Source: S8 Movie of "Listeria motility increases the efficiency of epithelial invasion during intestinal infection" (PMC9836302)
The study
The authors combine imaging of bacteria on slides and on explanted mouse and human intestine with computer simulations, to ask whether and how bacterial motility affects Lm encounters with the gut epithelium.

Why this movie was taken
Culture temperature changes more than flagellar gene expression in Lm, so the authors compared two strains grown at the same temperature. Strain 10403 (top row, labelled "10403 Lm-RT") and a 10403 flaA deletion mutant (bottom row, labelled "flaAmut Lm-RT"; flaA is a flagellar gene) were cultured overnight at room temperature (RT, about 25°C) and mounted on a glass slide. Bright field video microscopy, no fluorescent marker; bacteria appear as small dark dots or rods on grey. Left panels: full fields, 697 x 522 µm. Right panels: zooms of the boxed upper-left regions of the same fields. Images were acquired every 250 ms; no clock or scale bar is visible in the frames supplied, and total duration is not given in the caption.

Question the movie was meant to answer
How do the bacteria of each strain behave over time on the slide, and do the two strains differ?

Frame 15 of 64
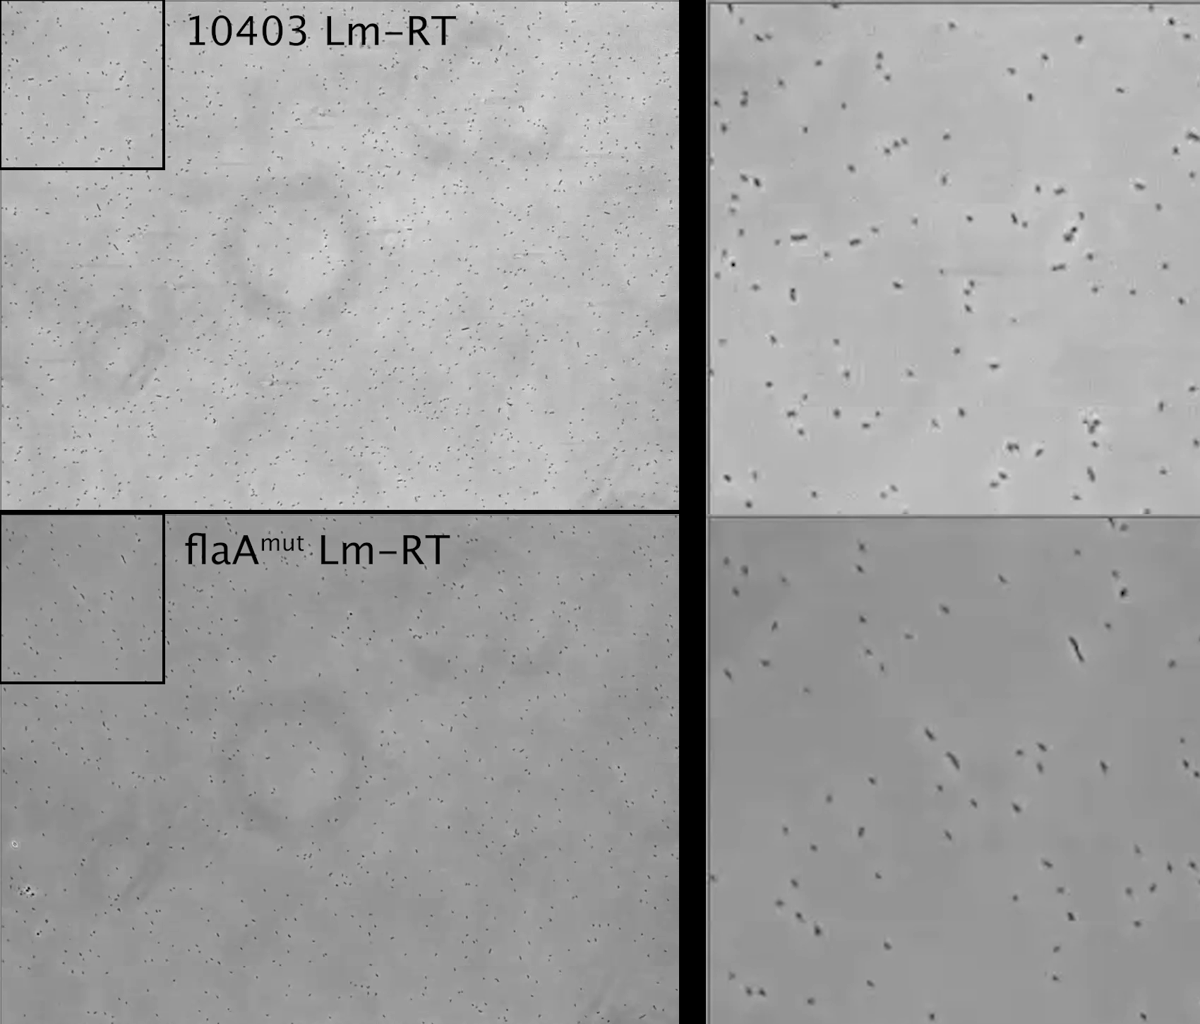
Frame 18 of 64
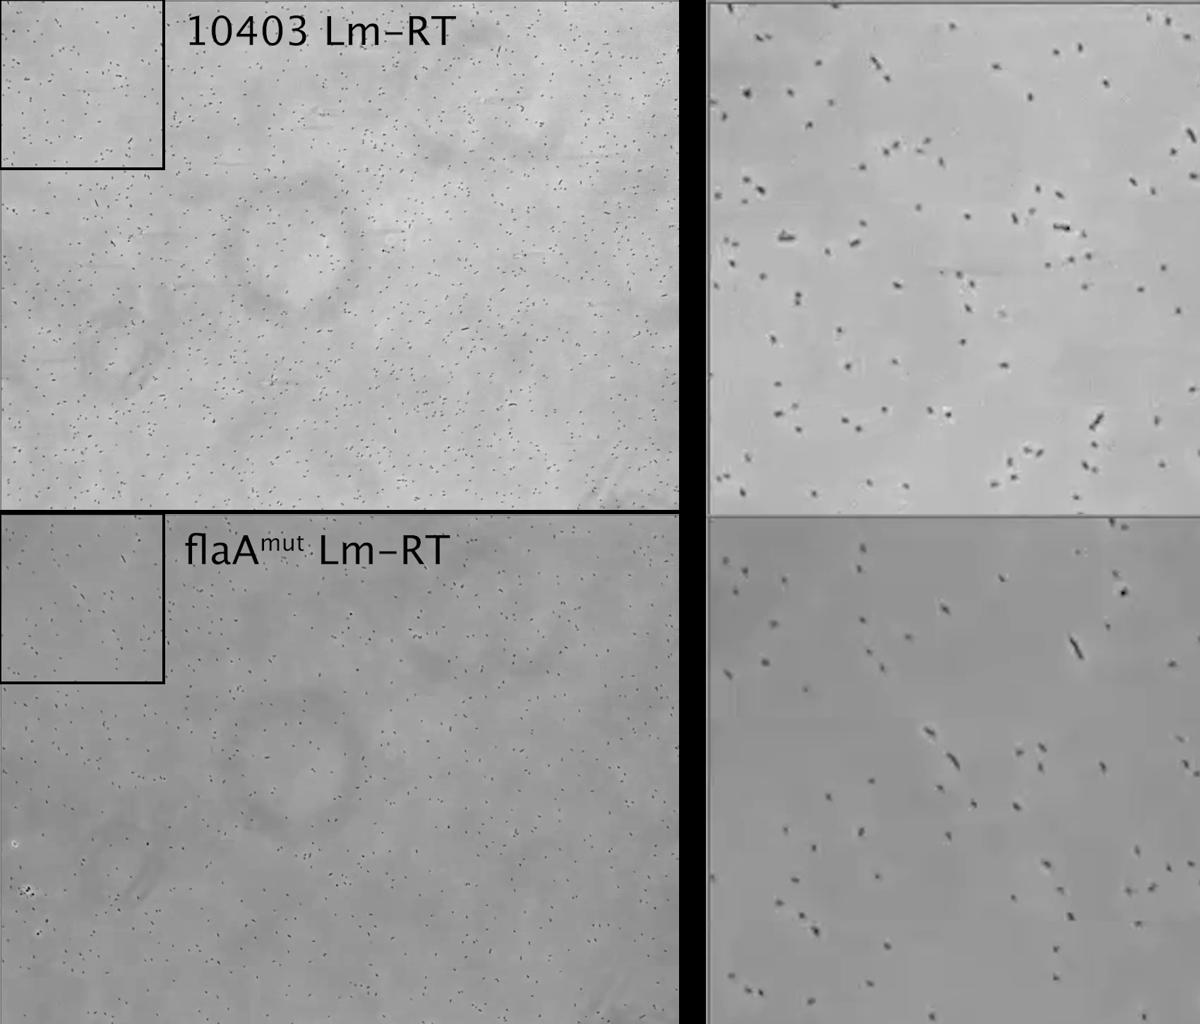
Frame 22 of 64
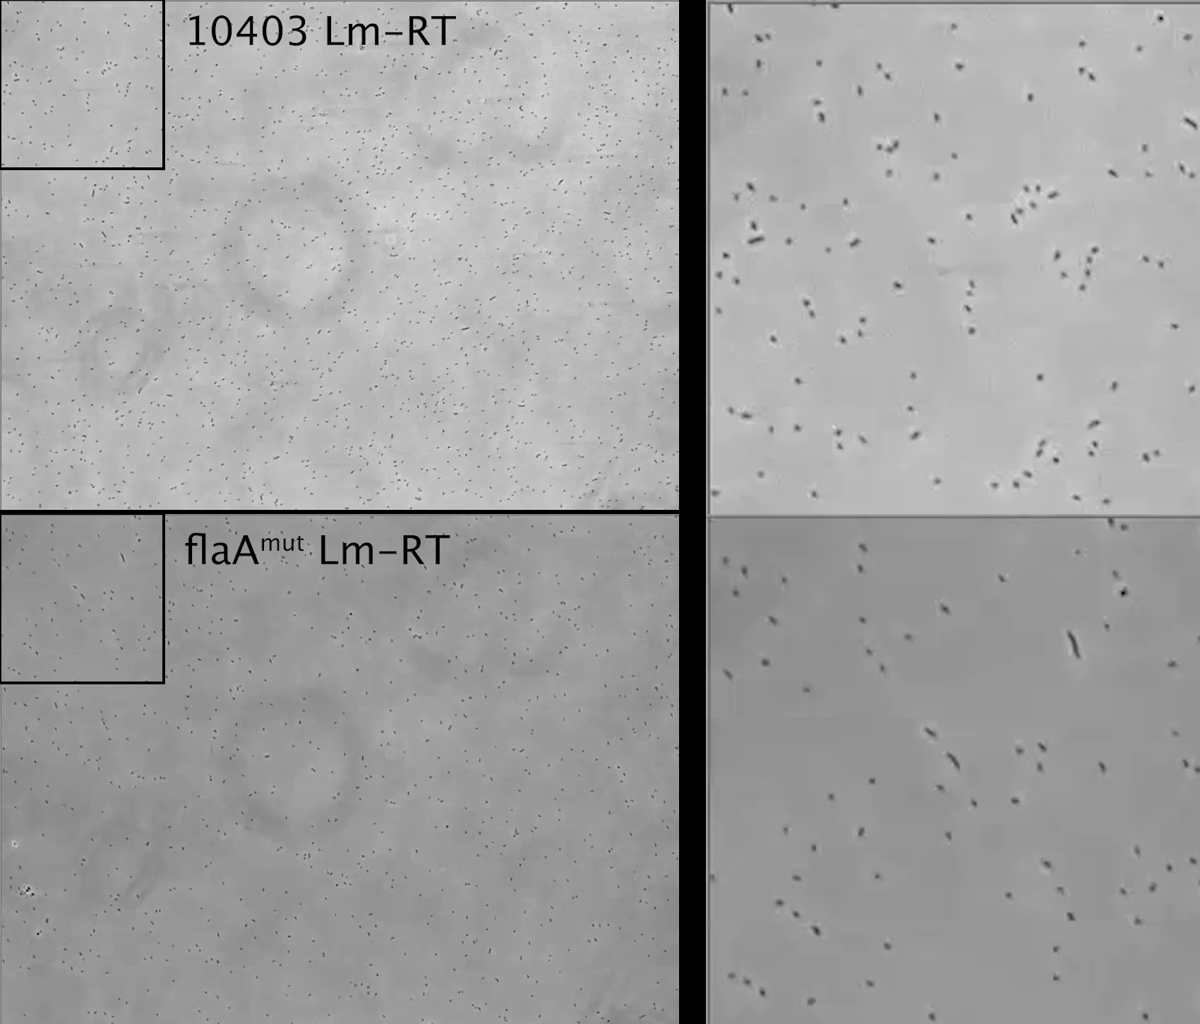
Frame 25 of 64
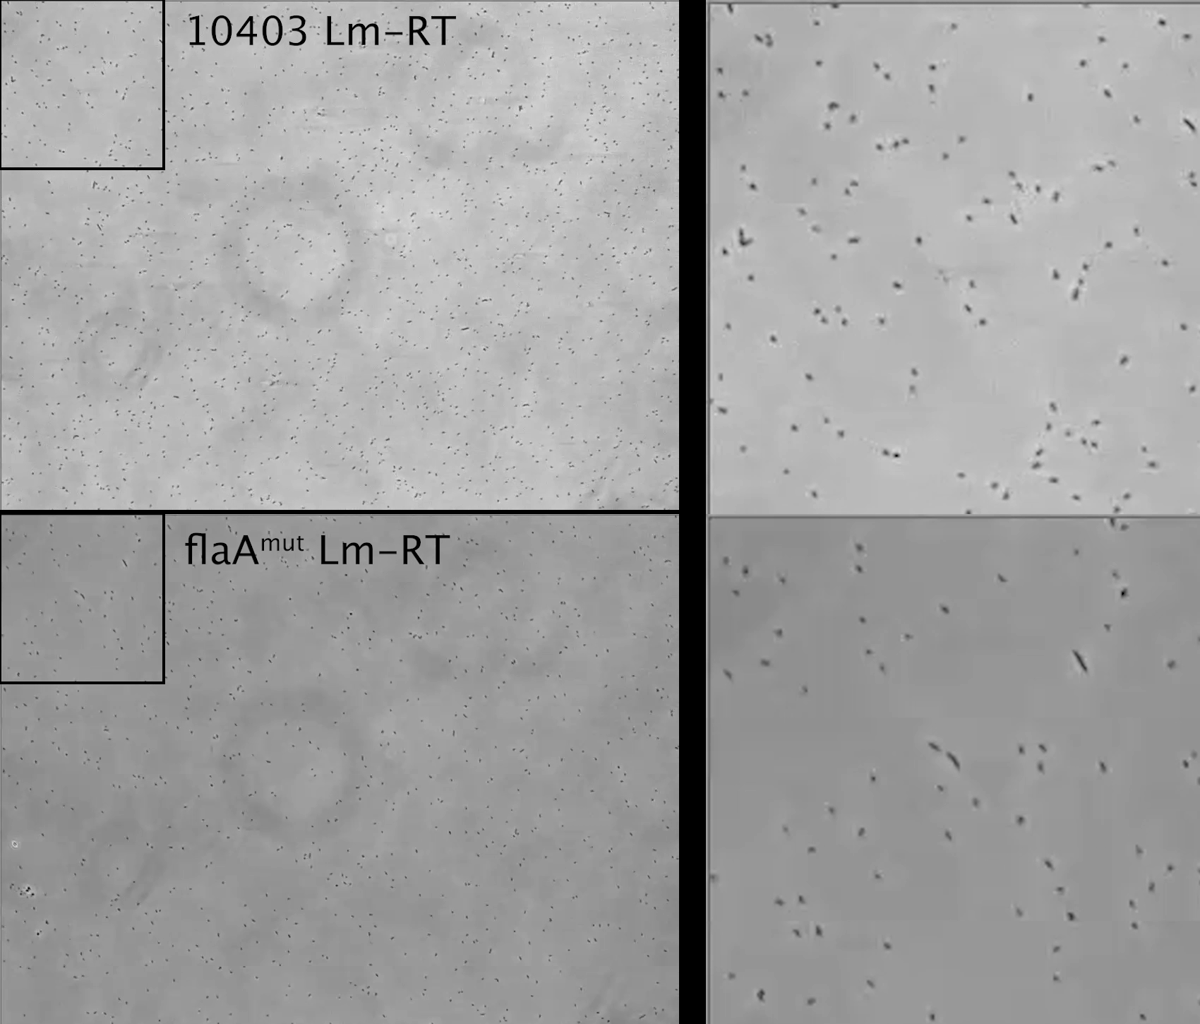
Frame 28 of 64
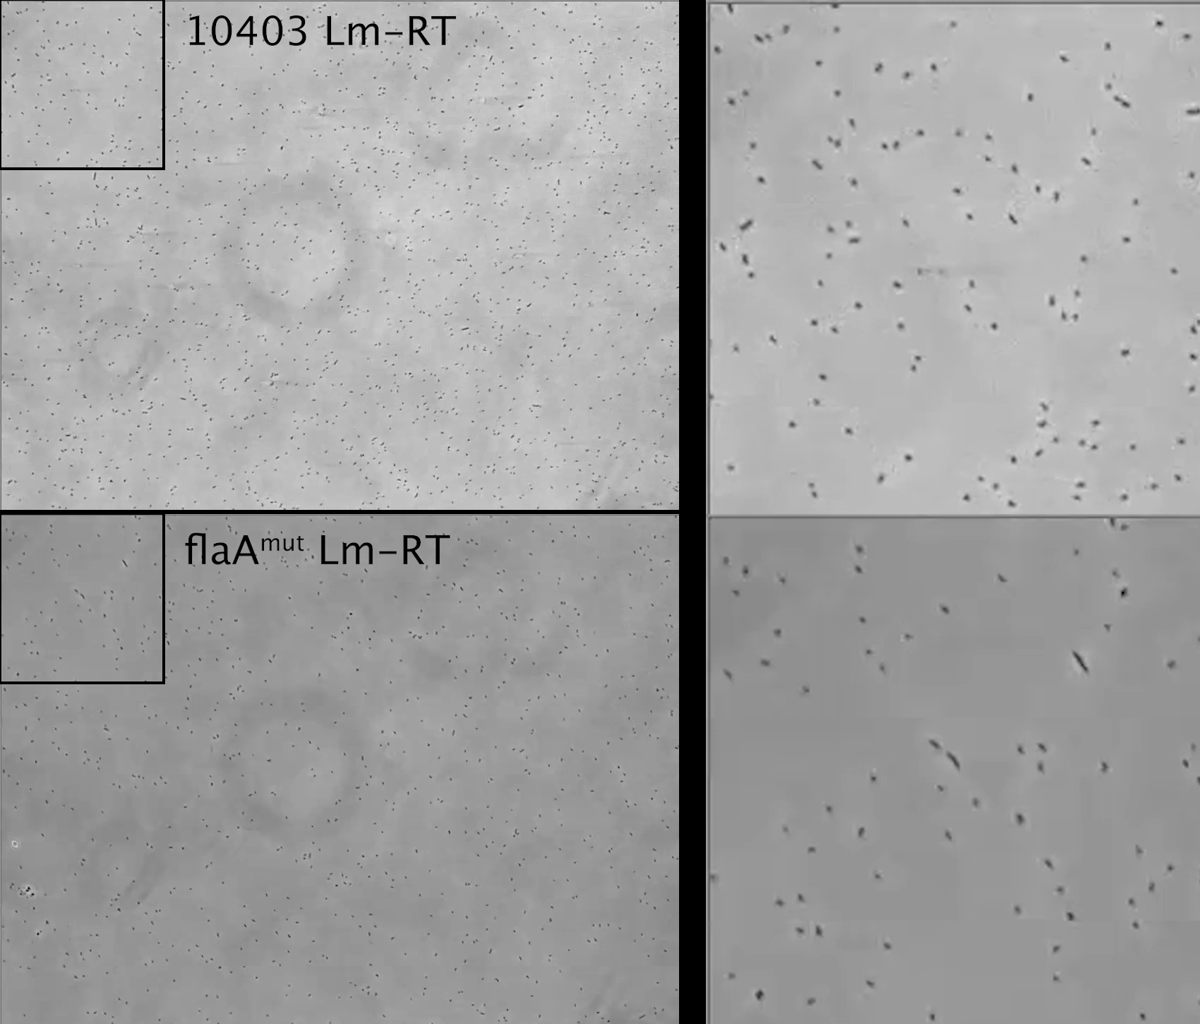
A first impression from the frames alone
One elongated swimmer patrols back and forth in a small area using whole-body turns. Frames 15-47 are one unbroken stretch of the 10403 clip, because frame 15 is a restart and frame 35 joins smoothly onto the opening images. Read in that order, the cell runs left along a nearly level axis (15-24) and turns beside a shorter rod. It then runs up and right (28-33), swings again, runs right (34-40), swings once more and heads left again (44-47). By eye it travels roughly 60 µm but ends only about 10 µm from its start. In the last turn its axis seems to rotate one way through about 180° (level, tilted, steep, oppositely tilted, level) with little travel. That would be a U-turn led by the same pole rather than motor-driven backing up. The notes describe each turn but not this confinement. Possible causes are flagellar reorientation, an elastic or intermittent hold on the glass, or two joined cells with competing bundles. Pole identity is not resolved at 250 ms, and identity through the L-shaped contact is probable, not certain.

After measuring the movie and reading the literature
A long Listeria swims out and back
One unusually long swimming Listeria cell covered about 65 µm in about 7 seconds and ended 12 µm from where it started, but simulated random swimming returns this close about one time in eleven, and how the cell turned cannot be read at four images per second.

A bacterium that swims 65 µm and ends 12 µm from its start looks as though something is holding it. The journey is real, in one cell. The 10403 clip loops, and frames 15-47 are a single pass with three repeated images. Over the 30 remaining frames the long rod runs left, meets a shorter rod, returns right along a different line, slows to a near-stop, and heads left again. Path is 64.8 µm, net displacement 12.0 µm, and it stays within 27 µm. Both rods keep their lengths through the contact, so a swap is unlikely.

Some evidence points to something special. Its extent for its path is lower than in all 33 other motile zoom cells, and only one of 33 has as low a net-to-path ratio. But it was noticed for looking confined. It swims at 8.9 µm/s, near the median, and turns 26 degrees per image, as its neighbours do. Random walks built from its own step lengths match both its return and its compactness in 5-7% of runs, so at least one such track among 23 fast cells is more likely than not (0.72-0.79). In S2, another Lm-RT movie, 5 of 104 comparable tracks were as folded in net-to-path; the non-motile S1 population had almost no moving tracks.

A link to cell length is untested in S8, where no other motile zoom cell exceeds 3.9 µm. The single clear counterexample is an even longer S2 rod that runs nearly straight for roughly 140 µm before stalling.

The same-pole U-turn is confirmed in none of three turns. In the last, the axis goes 17, 42, 42, 143 and 187 degrees; the middle jump is +101 or -79 degrees, so a U-turn and a change of leading pole both fit. The first turn looks more like pole exchange, heading changing by about 150 degrees and axis by about 20, but this depends on separating two overlapping rods. Slowing before the last turn would suit a stop or a weak tether; no fixed pivot is seen.

The paper does not single out this cell. It plots slide turning angles and persistence, shows folded Lm-RT tracks and matches slide swimming with a persistent-walk model. Run-and-stop/reverse swimming in elongated E. coli and reversal after jamming are published. Listeria is the only new element, in one chance-compatible track. Ordinary swimming is the likeliest account; the cause of each turn is untested.

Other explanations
1. Length-linked run/stop/reverse swimming; about 10%. For: turn 1 geometry; slowing from 2.3 to 0.28 µm per frame over frames 39-43 before turn 3; known in elongated E. coli (PMC5435708). Against: one cell, turns 2 and 3 unresolved, straight-running S2 rod. The S8 length correlation (rho 0.14, p 0.43) is uninformative because no other motile cell is long.
2. Contact-induced reversal, turn 1 only; possible within the main view. For: the turn coincides with the L contact, as in jammed E. coli (PMC7326100). Against: a chance overlap at another depth would look the same; no comparable collision was seen at turns 2 and 3.
3. Elastic or intermittent tether; about 5%. For: the slowing and near-stop at the right-hand end (frames 39-43). Against: no fixed pivot, and outward and return legs lie about 25 px (9 µm) apart in y. Not excluded.
4. Two joined cells with competing bundles; about 4%. For: hooked outlines in frames 27 and 45. Against: compression and overlap can make these; no septum is resolved.
5. Identity swap at contact; about 3%. Lengths are conserved.
6. Loop or duplicate-frame artefact: excluded as the source of the return.

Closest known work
Nearest: PMC5435708 (opened). Lengthened E. coli have restricted tumble angles and shift from run-and-tumble to run-and-stop/reverse. Same: a long peritrichous cell that slows and goes back. Different: drug-elongated E. coli in homogeneous medium, many cells. Left as new: only the species, in one cell with unresolved turns.
PMC7326100 (opened): E. coli reverse head-to-tail when stopped by neighbours, without motor switching, also in bulk-grown cells. Different: labelled flagella, swarm setting.
PMC10470941 (opened): near-surface swimming of L. monocytogenes grown at 22 C; median residence 0.62 s, trajectories 'relatively linear'. No elongated or returning cell in the passages read.
PMC8291660 and PMC7940165 (search abstracts only): tumble reorientation in E. coli; modelled bundles in elongated B. subtilis-like cells.

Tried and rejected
Loop splice as the source of the return: rejected. Swap at contact: unlikely on length. The automatic linker made one hybrid track that jumped from a small neighbour to the target; it was in the first comparison of 34 and is removed in the rerun of 33, with the same conclusion. The target itself was followed from hand-set starting points. A first statement that S8 shows no length effect is withdrawn: no long cells remain to compare. First S2 script returned nothing; rerun with a faster filter. S2 detection is contaminated by drawn tracks later in the movie (spots rise from 225 to 1,034) and its lengths are blob sizes, so no S2 length test was made; the five folded tracks begin in frames 1-11.

